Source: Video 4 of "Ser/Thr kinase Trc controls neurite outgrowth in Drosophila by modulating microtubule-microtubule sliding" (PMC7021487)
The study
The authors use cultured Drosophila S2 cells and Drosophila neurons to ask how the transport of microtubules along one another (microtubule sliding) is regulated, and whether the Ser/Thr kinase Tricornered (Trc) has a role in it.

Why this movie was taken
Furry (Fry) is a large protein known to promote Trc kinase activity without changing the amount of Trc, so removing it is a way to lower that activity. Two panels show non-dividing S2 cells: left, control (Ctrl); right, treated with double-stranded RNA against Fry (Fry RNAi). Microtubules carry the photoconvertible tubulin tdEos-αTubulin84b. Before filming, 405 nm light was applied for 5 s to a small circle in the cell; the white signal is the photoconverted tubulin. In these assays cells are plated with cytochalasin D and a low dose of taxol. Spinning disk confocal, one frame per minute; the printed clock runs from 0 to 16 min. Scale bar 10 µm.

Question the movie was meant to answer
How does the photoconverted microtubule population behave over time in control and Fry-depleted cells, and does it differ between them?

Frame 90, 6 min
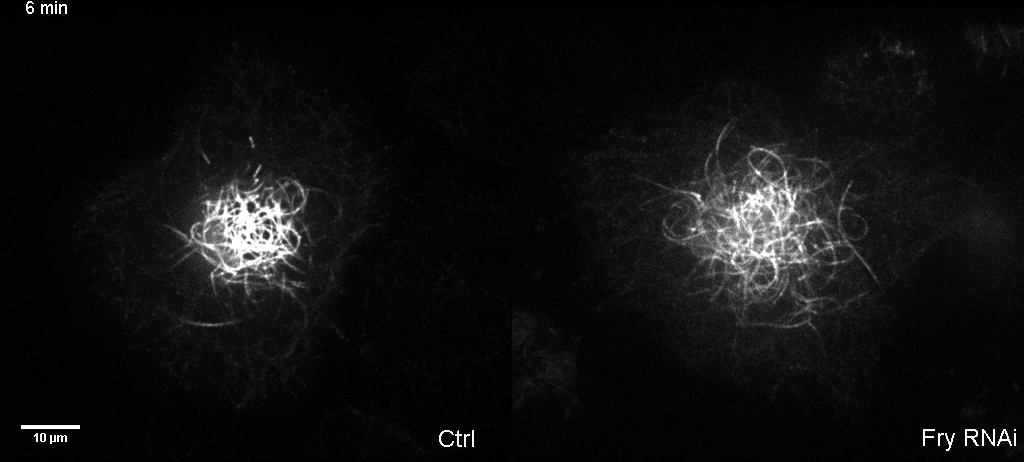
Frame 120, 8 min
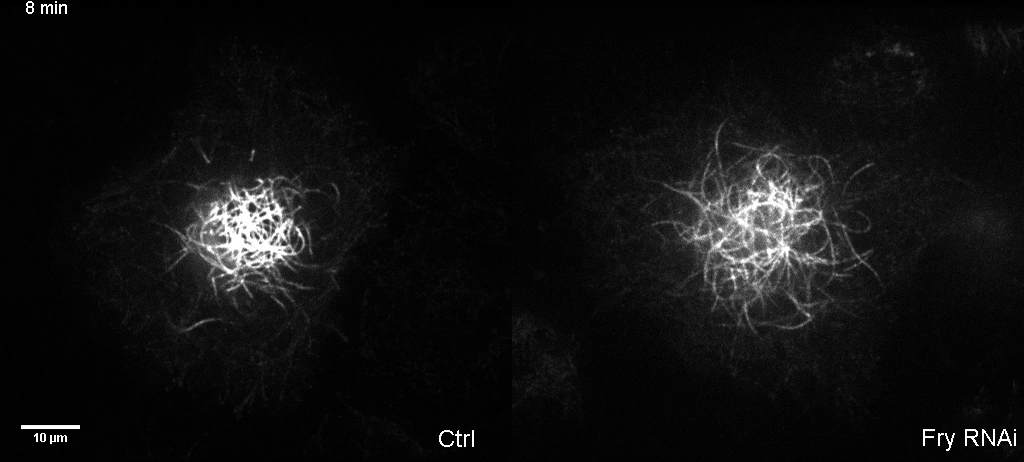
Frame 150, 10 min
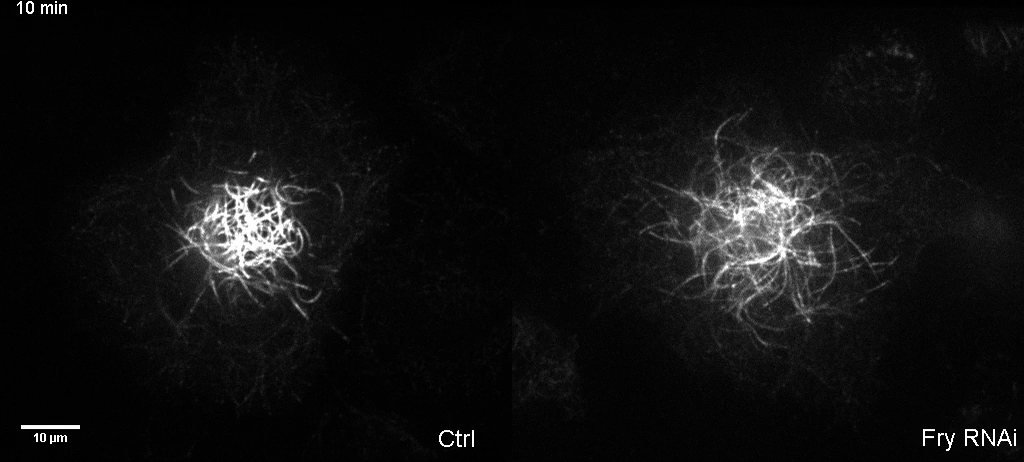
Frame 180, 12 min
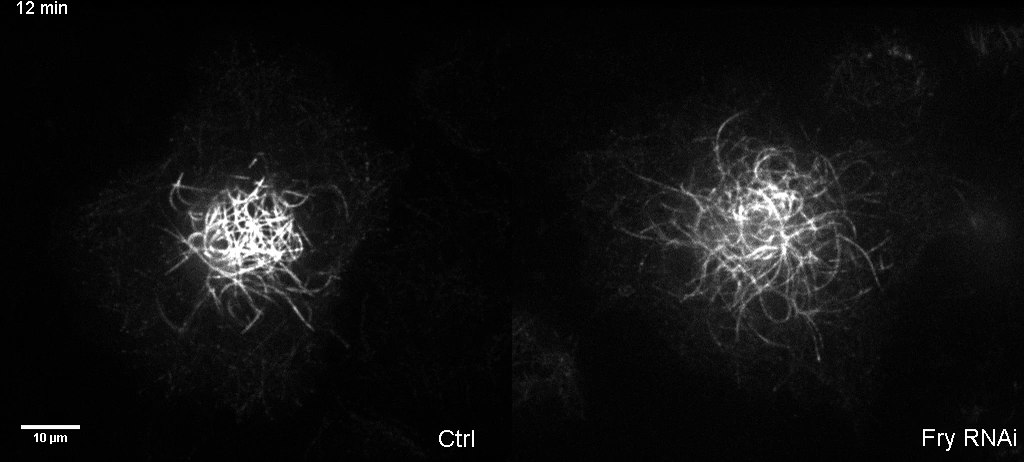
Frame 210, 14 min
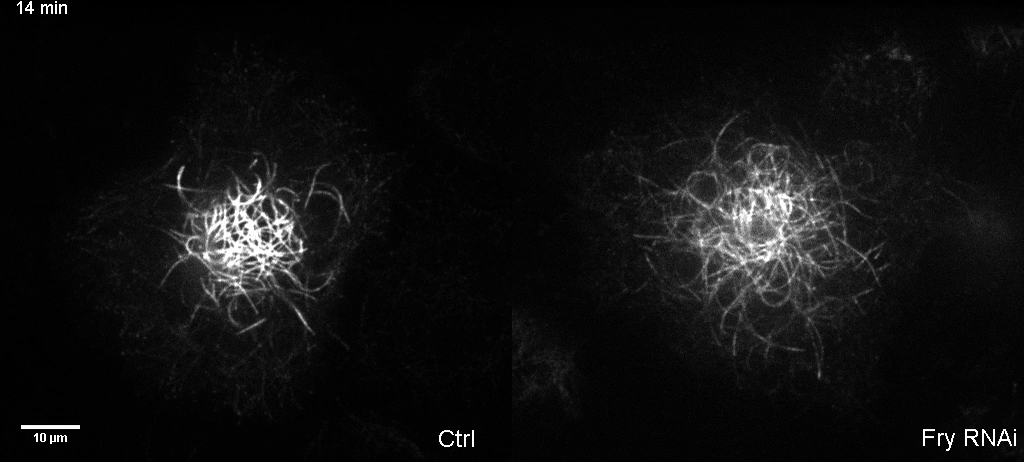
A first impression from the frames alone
An aster-like focus appears and holds its place while the filaments around it change. Frames: from 8 min several marked filaments radiate from one bright point. It stays within about a micrometre of the same place through 13 min, although the filaments entering it bend and change. From 10 min it looks like a half-aster, with filaments fanning toward the cell's lower side. Established: interphase S2 microtubules are mostly not organised by a centrosome, so a radial focus is not expected by default. Inference: once sliding loosens the tangle, a crosslinker, a minus-end-gathering motor or a fixed attachment may collect filament ends. Alternatively, a pre-existing site was uncovered as the dense core thinned. The notes tracked the point but did not consider active focusing. One cell, and the focal plane may have shifted.

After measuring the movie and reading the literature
Filaments meet at one steady star-like point
In the one Fry-depleted fly cell shown, marked microtubules fan out from a bright spot that becomes clear at about 8 minutes and stays within about a micrometre until at least 13 minutes while filaments around it rearrange; why they meet there was not tested.

In the one Fry-depleted S2 cell shown, the marked microtubules start as a dense disc and spread. The reader's star is there. Enlarged, several filaments meet at a bright point at the lower right of the loosening core from 8 min and fan toward the lower side. The point holds within about 1.2 µm through 13 min, with neighbour drift under 0.1 µm. Its surroundings change: the spoke pattern at 13 min hardly matches that at 8 min (correlation 0.20), although change slows from 10 min (0.60-0.78 between minutes).

The tests that would name a cause cannot be run here: there is no z-stack, end marker, organiser marker or motor depletion. What can be measured is mixed. At 6 min, with no clipping, the spot is no brighter than its surroundings; by 8 min it has risen from 151 to 221 while they fell from 152 to 129. Simple uncovering does not predict that, so filaments entered the point or the focal plane. But the spot was also bright at 2 min, when half of it was clipped, and the rise is only 21% when counted from 5 min. My radial score was already high at this place before 8 min, and it failed to separate synthetic asters from random sticks. Whole-cell and neighbour sharpness do not step at 7-8 min, yet the lower-left edge of the cell sharpens at 6-8 min and its image correlation is lowest then. A focal change inside the cell remains possible.

Nothing ties the star to Fry. I saw star- or fan-like junctions in 3 of 4 enlarged cells from other movies, under Pavarotti depletion or overexpression, one of them from the start. A screen for bright radial hubs passes 6 of 19 other cells and 3 of 6 controls; it agrees with my eye in only one cell.

The most economical account is a filament junction, perhaps crosslinked or tied to a fixed site, that became prominent as the tangle loosened (about 50%). A weak organiser beside what may be the nucleus, active gathering of ends, and a focal effect stay open. Kinesin-1 is described as crosslinking parallel filaments, and motor-driven focusing is known in human cells and with purified motors. Active focusing here would be a new case of a known kind, and it is unproven.

The paper measures marked tubulin leaving the first zone and shows this cell only at labelled 0 and 16 min. I found no mention of the star. Faster z-stacks with minus-end and centriole markers, with dynein or Ncd depletion, would decide.

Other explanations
1. Active gathering of ends by dynein, Ncd or another crosslinker, about 15%. For: rise at 7-8 min, fixed place, changed spokes. Against: rise lasts only about 2 min then contrast falls to 1.20 at 16 min; similar figures without Fry RNAi; polarity unseen.
2. Pre-existing organiser, such as a weak interphase centrosome or Golgi-linked site, about 20%. For: fixed place beside a round grey area that could be the nucleus (inference); Video 8 fan visible from the start. Against: no star at 6 min with no clipping, or at 4-5 min with 6% clipped; no marker.
3. Focus change, or filaments crossing at different heights, about 15%. For: single plane; in the lower-left periphery sharpness rises 0.142, 0.176, 0.201 at 6-8 min and image correlation is at its lowest, 0.17, at 7-8 min, though arriving filaments would do the same. Against: no step at 7-8 min in whole-cell (0.208, 0.210) or neighbour sharpness (0.122, 0.122), and whole-cell correlation does not dip (0.42).
4. Drift and repeated frames: rejected for 8-13 min.

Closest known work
Nearest opened: PMC4739764 (passages), same laboratory, S2 cells and neurons: kinesin-1 slides antiparallel filaments, crosslinks parallel ones without net movement, and cortical dynein sorts minus ends in axons. Same: cells and motors. Differs: ends are labelled, and no focus in S2 cells in the passages read. PMC9307276 (passages): in human interphase cells lacking centrioles, dynein and self-clustering build one compact organiser with a radial array; differs in species and in markers. PMC6037785 (passages): purified human kinesin-14 makes asters from preformed filaments in about 8 min with soluble tubulin; differs in being in vitro. PMC5419478 (passages): fly centrosomes can persist as interphase organisers; no S2 statement found. PMC4447278 (abstract only): acentriolar organisers in fly cells. Left as new: only a live example, in one Fry RNAi S2 cell, of a steady junction becoming visible during sliding. Searches found no such report, but did not return the older S2 array papers, so absence is weak.

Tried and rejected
First radial score gave horizontal lines the wrong angle, discarded. The corrected score passed orientation tests but not the synthetic aster test, so it proves nothing about asters. The cross-movie peak ranking picked label text and edge crossings. The hub-plus-radial screen uses thresholds set after seeing the reported site and misses two of the three junctions I saw by eye. Spoke counts do not discriminate. Drift and repeated frames rejected as causes; a focal change inside the cell is not rejected.

